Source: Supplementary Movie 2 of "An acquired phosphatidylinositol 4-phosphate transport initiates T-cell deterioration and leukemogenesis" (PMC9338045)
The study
The authors made knock-in (KI) mice whose T-cells express human ORP4L, a lipid-binding protein, and study phosphoinositide lipids in these cells after stimulation through CD3.

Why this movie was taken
To follow the lipid PI(4)P in living ORP4L KI T-cells, with or without knockdown of PI4KIIIα, an enzyme that makes PI(4)P from PI at the plasma membrane (PM). Green is GFP-P4M-SidM, a probe that binds PI(4)P; the authors measured it at the PM (the cell circumference) and at the Golgi complex. Left panel, labelled siNT: presumably non-targeting control. Right panel, labelled siPI4K IIIα: knockdown. Confocal time-lapse at 37 °C; the methods give 20-s intervals, with about 100 s of baseline before the stimulus (anti-CD3, 10 µg/mL). No clock, stimulus mark or scale bar is seen in the first and last frames; the file repeats images (about 71 distinct of 300).

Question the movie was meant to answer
How does the PI(4)P probe signal at the PM and at the Golgi behave over time after anti-CD3, and does PI4KIIIα knockdown make a difference?

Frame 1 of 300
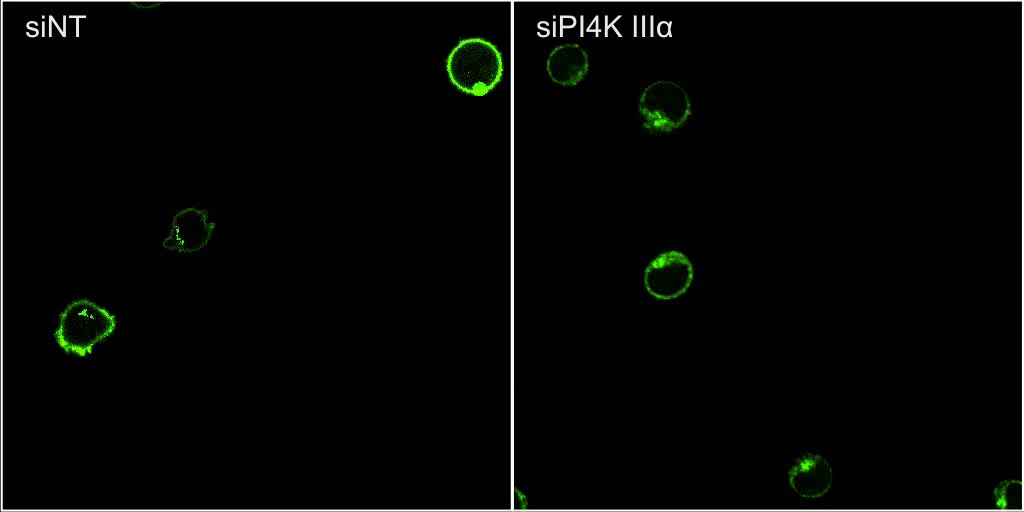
These T-cells keep PI(4)P in two main pools, at the plasma membrane (PM) and at the Golgi, and GFP-P4M-SidM marks both by binding the lipid. At the PM, PI4KIIIα makes PI(4)P from PI, and PIP5-kinases convert it to PI(4,5)P2; the Golgi relies largely on other PI4-kinases. In normal T-cells, CD3 engagement makes PLCγ1 split PI(4,5)P2 into IP3 and diacylglycerol. In leukaemic T-cells that express ORP4L, ORP4L instead joins CD3ε and Gαq/11 to PLCβ3, which makes the IP3 (PMC5025801), and these ORP4L cells probably use that route too. Either way PI(4)P must be replenished, and the knockdown asks how far that depends on PI4KIIIα.

The cells are probably still at baseline, though no stimulus mark confirms it. In the control panel, PI(4)P is mostly at the PM: two cells have strong rims, one with a dense knob at its edge, the other with patches on an irregular, ruffled surface and a small internal, probably Golgi, cluster. A third cell is much dimmer. In the knockdown cells the probe gathers in a patch to one side of a dark interior, probably the Golgi squeezed beside the large nucleus, and the rim is weaker than in the two strong controls. This may mean a smaller PM share at rest, but the central knockdown rim outshines the dim control's, so probe expression varies too much to say, and each cell's change from its own start is the safer comparison.

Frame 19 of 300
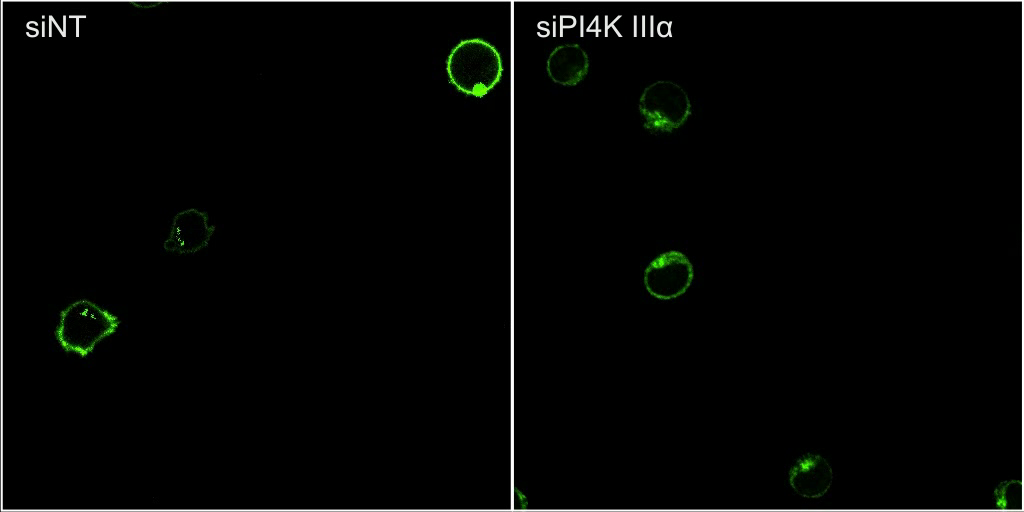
The cells are probably still resting: about four or five distinct images have passed, which at 20-s intervals falls inside the stated baseline of about 100 s. Yet PI(4)P signal at the PM is already falling in both panels, by 16–30% in the control rims, most in the dim cell, and by about 20% in the knockdown rims. The Golgi spots and patches lose less, roughly 5–15% in most cells, so the loss is not perfectly even. Photobleaching probably explains much of a fade that starts with the first image and looks the same with and without PI4KIIIα knockdown. Real PM PI(4)P consumption, from an earlier stimulus or resting turnover, cannot be excluded. This drift is the background against which any later drop must be judged.

The ruffled control cell pushes its pointed side out into a spikier protrusion, probably by actin remodelling. Folded membrane packs more probe into the optical section, so bright patches there need not mean more PI(4)P per area.

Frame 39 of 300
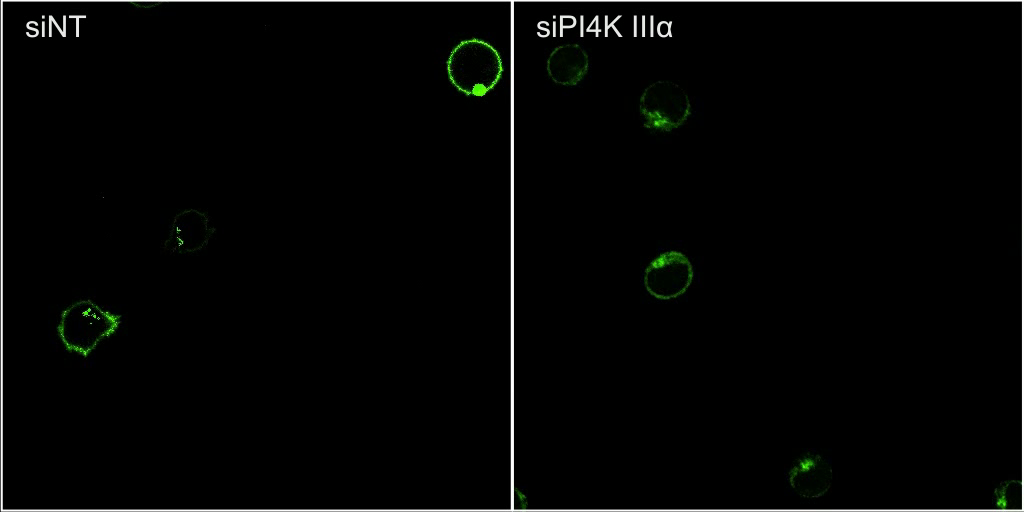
T-cells in both panels are now losing PI(4)P from the PM while the Golgi pool largely holds. About nine distinct images have passed, roughly 160–180 s, so anti-CD3 has probably been added, though nothing marks it. In the controls, the dim cell's rim falls to about a third of its start while its Golgi spots stay crisp. The ruffled cell's rim drops to just over half while its internal spots persist, and the round cell's rim narrows to about two-thirds around a knob that stays bright.

The knockdown cells do much the same. Their rims fall to 52–60% of the start, and so does the broader crescent around the nucleus, while the compact Golgi core stands out above it almost as strongly as before. PI4KIIIα knockdown therefore makes no visible difference to the early drop.

Bleaching alone should dim both pools by the same fraction, so the selective rim loss points to real PM consumption, probably PI(4)P conversion to PI(4,5)P2 for PLC and perhaps direct hydrolysis. Faint rims do reach the display floor sooner than bright spots, which exaggerates the contrast. In killer T-cells forming a synapse, PM PI(4)P and PI(4,5)P2 likewise fall together within 2 minutes (PMC6162341).

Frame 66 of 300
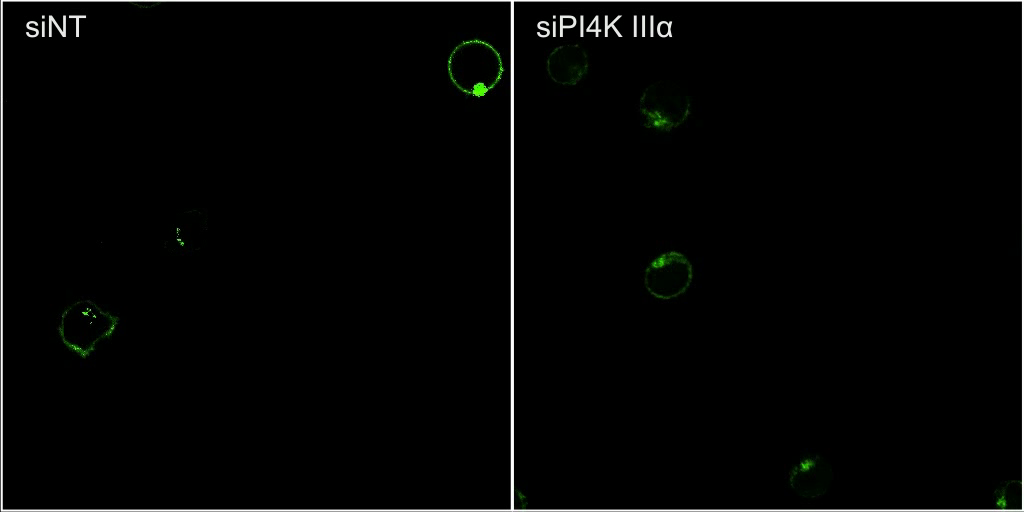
T-cells in both panels keep drawing down PI(4)P at the PM, with no recovery by roughly 300 s (about 15 distinct images), while the Golgi pool declines more slowly. The dim control's rim fades to under a tenth of its start around persistent, slightly smaller Golgi spots. The ruffled cell's rim thins into patches, down to about a quarter, as its protrusion blunts, so flattening of folded membrane may add to the loss there. The round cell's rim falls to about two-fifths beside a knob that stays solid.

The knockdown rims fall evenly, all to 30–35% of their start, which lies within the control range. Their compact Golgi cores still stand out clearly as the crescent around them empties. So the PM drop is not slower or faster without normal PI4KIIIα, at least in these cells.

The decline is gradual in every cell, which suits PI(4)P consumption outrunning supply better than an abrupt probe release. Neither the Golgi nor the cytosol gains signal, which gives no support to the idea that freed probe moves to the Golgi. Bleaching probably still contributes.

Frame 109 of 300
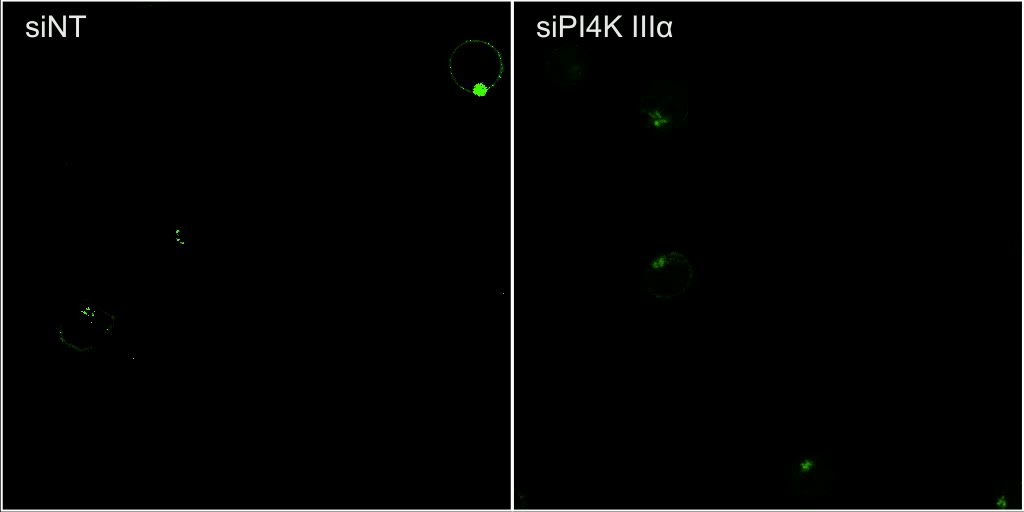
T-cells in both panels now lose most of their visible PM PI(4)P, and none rebuilds it by roughly 500 s (about 26 distinct images). The ruffled control cell fades steadily to faint arcs at about 4% of its start, the dim cell's rim disappears, and the round cell's rim thins to a dotted line at about 13%. The knockdown rims reach 9–13%, the central one falling steadily with the rest. Golgi PI(4)P outlasts the rim in both panels. Control spots stay crisp at about half to 60% of their start. In the knockdown, the patch looks smaller mainly because the crescent around the nucleus empties, which leaves the compact Golgi core behind.

In the ruffled cell, rim and Golgi spots began at similar brightness, so the near-total rim loss beside surviving spots is a real difference between pools, not a display effect. Continued PI(4)P consumption beyond resupply could explain it. The shared decline shows no PI4KIIIα-dependent difference, perhaps because knockdown is incomplete. No cell gains Golgi or cytosolic signal, and the haze inside the cells fades in both panels, so bleaching probably contributes, although released probe could be too dilute to see.

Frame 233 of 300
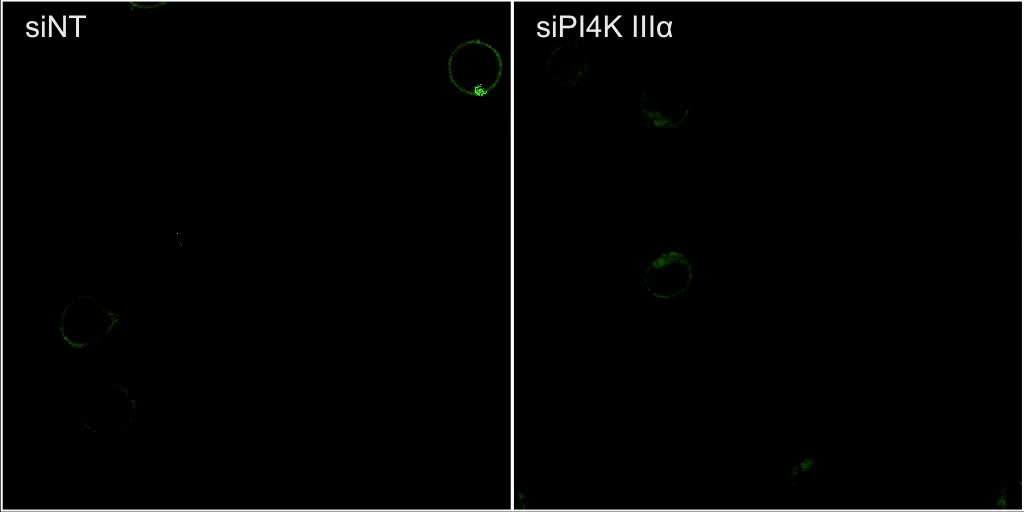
T-cells in both panels pass their lowest PM PI(4)P and begin to rebuild it while the Golgi pools keep shrinking. The low comes at about 720–730 s in the round control and the central knockdown cell, and between about 830 and 970 s in the others, with rims at 5% of their start or less. By about 1,100 s (55 distinct images) the round control has a continuous rim and the central knockdown cell a thin outline, each back to about 15% of its start. The other knockdown cells (4–8%) and the ruffled control (5%) are behind, and the dim control has barely begun. Knockdown therefore does not visibly delay the turn.

A further control cell drifts into the field at about 650 s with bright internal spots and almost no rim. Its spots then fade as a thin rim appears.

Bleaching cannot restore signal, so the earlier loss was at least partly reversible, and the round cell's unchanged diameter argues against large focus drift. PM synthesis probably overtakes consumption as signalling eases, supplied in the knockdown by residual PI4KIIIα or another source.

Control Golgi spots are nearly gone by about 850 s, before most of the rim recovery. In the knockdown, the compact Golgi core also sinks while the crescent around it refills, so the patch looks broader. Golgi PI(4)P may be consumed or exported, or the probe bleached. The round cell's knob shrinks and turns mottled, a sustained decline.

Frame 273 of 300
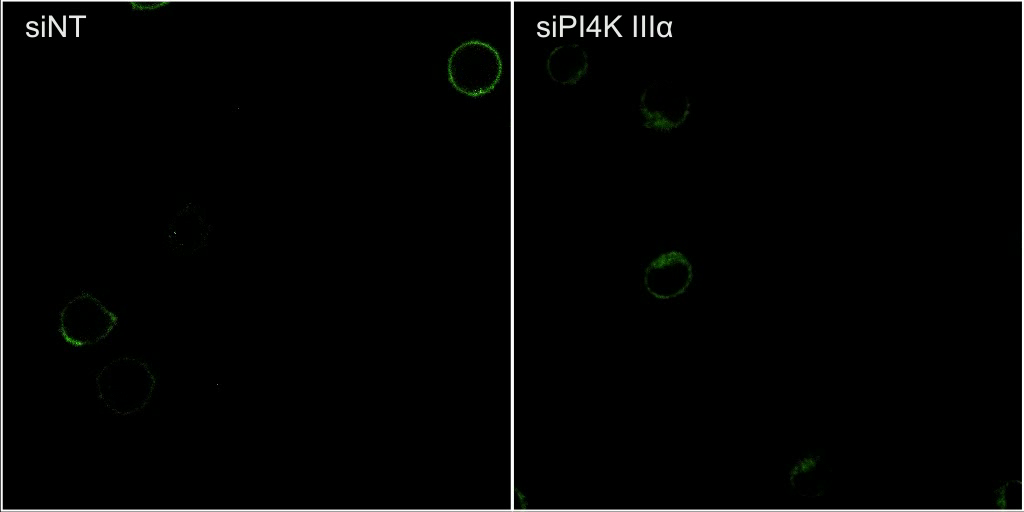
T-cells in both panels keep refilling PM PI(4)P, and by roughly 1,280 s (about 64 distinct images) neither panel is clearly ahead. The round control cell's rim becomes continuous and thicker, about doubling to 29% of its start, the ruffled cell regains most of its outline at about 12%, and the dim cell shows the first trace of a ring. The newly arrived neighbour shows a full, thin rim as it shifts toward the ruffled cell. A control at the edge of the field, of which only a sliver is seen, becomes brighter than it began. The knockdown rims reach 14–30% of their start, the central one closed and the others partly broken. They look weaker than the round control's because they began dimmer. PM synthesis probably now exceeds consumption in both panels as PLC signalling wanes.

The round cell's knob collapses early to a few spots and stays low while its rim rises, so a simple gain change cannot explain this cell. PI(4)P or probe may be moving from an internal pool to the PM, but the knob could also be folded membrane leaving focus.

In the knockdown, the area of the Golgi patch brightens, but mostly in the broad crescent around the nucleus. The compact Golgi core stands out less and less above it, so the Golgi pool is not clearly recovering.

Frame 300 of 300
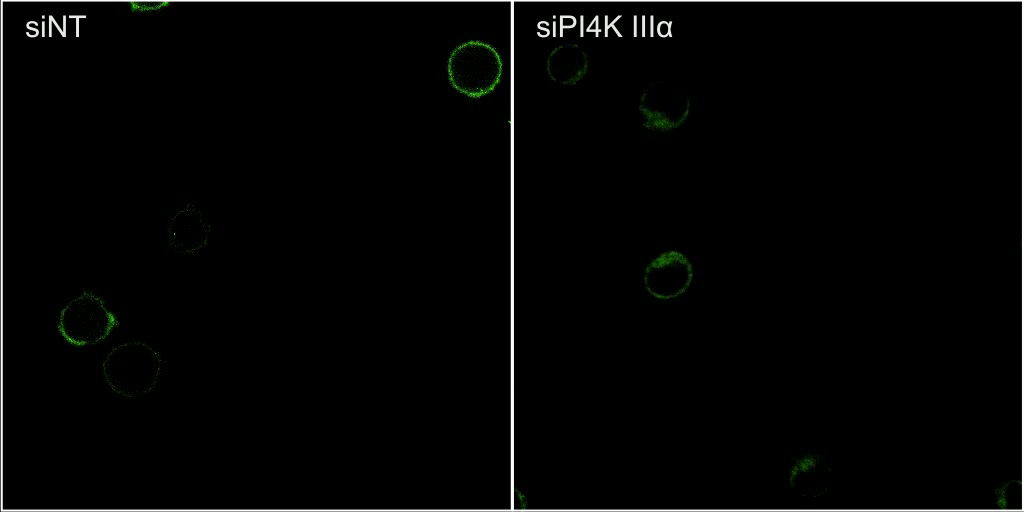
The control T-cells keep adding PI(4)P to the PM to the end (about 1,400 s, 71 distinct images), while the knockdown rims rise by about another fifth to a third and then level off over the last four or so images. The round control cell's rim thickens gradually to about 36% of its start as the last knob spots merge into it. The ruffled cell closes most of its outline at about 20%, and the dim cell regains a faint ring at about 16% beside one remaining Golgi spot. The control at the field's edge is now more than twice as bright as at the start, though it has also shifted further into view. In the knockdown, the central cell ends at about 36% with a complete, thin rim, and the others at 19–29%, the upper neighbour's rim still incomplete.

Relative to their own starts, the knockdown rims therefore refill about as far as the controls' rims. Only the late levelling-off hints at a limited PI4KIIIα supply, and a few images are weak evidence. The broad crescent beside the knockdown nuclei stays bright, but the compact Golgi core is barely distinct within it, so the Golgi pool has declined in both panels. Across the movie, both panels lost and then partly regained PM PI(4)P. With few cells, unequal starting brightness and saturated control rims, an effect of knockdown on the PM refill is not shown.

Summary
T-cells keep PI(4)P at the PM, largely made by PI4KIIIα, and at the Golgi, largely made by other kinases. CD3 signalling makes PLC consume PI(4,5)P2 and so draws on PM PI(4)P. The PLC is PLCγ1 in normal T-cells but PLCβ3 in leukaemic T-cells expressing ORP4L (PMC5025801), and so probably PLCβ3 here. Times are estimated from distinct images, and the stimulus is unmarked.

PM signal falls from the first images in both panels, to 52–60% of the start in knockdown cells and 33–64% in controls by about 180 s, while Golgi signal largely holds. By about 500 s the rims are at 13% or less, and they reach their low between about 720 and 970 s. They then return, to 16–36% of the start in the three measured controls and 19–36% in the knockdown by about 1,400 s. The round cell's diameter is constant to within 2%, which argues against large focus drift.

Control Golgi spots are nearly gone by about 850 s and barely return. The knockdown's compact Golgi cores sink too, while the crescent around the nucleus refills with the rim. PM consumption probably outran synthesis, then eased, with bleaching superimposed.

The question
The movie answers partly. PM probe falls first while Golgi signal holds, in both panels (frames 39 and 109). Later the PM partly recovers while Golgi signal runs down (frames 233 and 300). Measured against each cell's own start, knockdown changes neither the speed of the fall nor, clearly, the refill. Knockdown rims look thinner at the end because most began dimmer, and only their levelling-off in the last images sets them apart.

Few cells, saturated control rims, bleaching and an unseen stimulus time prevent a firm conclusion about PI4KIIIα dependence. In the same study's movie of a PI(4,5)P2 probe, control rims recover to 80–100% of their start and knockdown rims to about 45–60%, with a later low, so dependence on PI4KIIIα shows better one step downstream.

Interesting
Golgi signal outlasts the rim, then runs down as the rim returns, in both panels. Golgi PI(4)P might feed PM recovery or be consumed by lipid exchange, as OSBP does in other cells (PMC10664280). But in the companion movie of these cells without knockdown, bright specks outside the cells fade almost completely and never return, so bleaching could explain part of this one-way loss. Blocking Golgi PI4-kinases or OSBP, with a Golgi marker and unstimulated controls, would test it.

The round control cell's dense knob outlasts the rim, shrinking slowly, then collapses as the rim thickens. It could be an internal PI(4)P store, folded membrane or a probe aggregate. Its loss is clear, its identity is not. Z-stacks with PM and Golgi dyes, plus a non-binding P4M mutant, would separate these.

Knockdown Golgi patches look compact near 500 s and broad by 1,100–1,400 s. At matched brightness the central cell's patch is about four times broader late than near 500 s, so the display floor alone cannot explain it. The crescent refills while the compact core does not, which could mean Golgi dispersal, or probe on other membranes beside the nucleus. A PI(4)P-independent Golgi marker would decide.

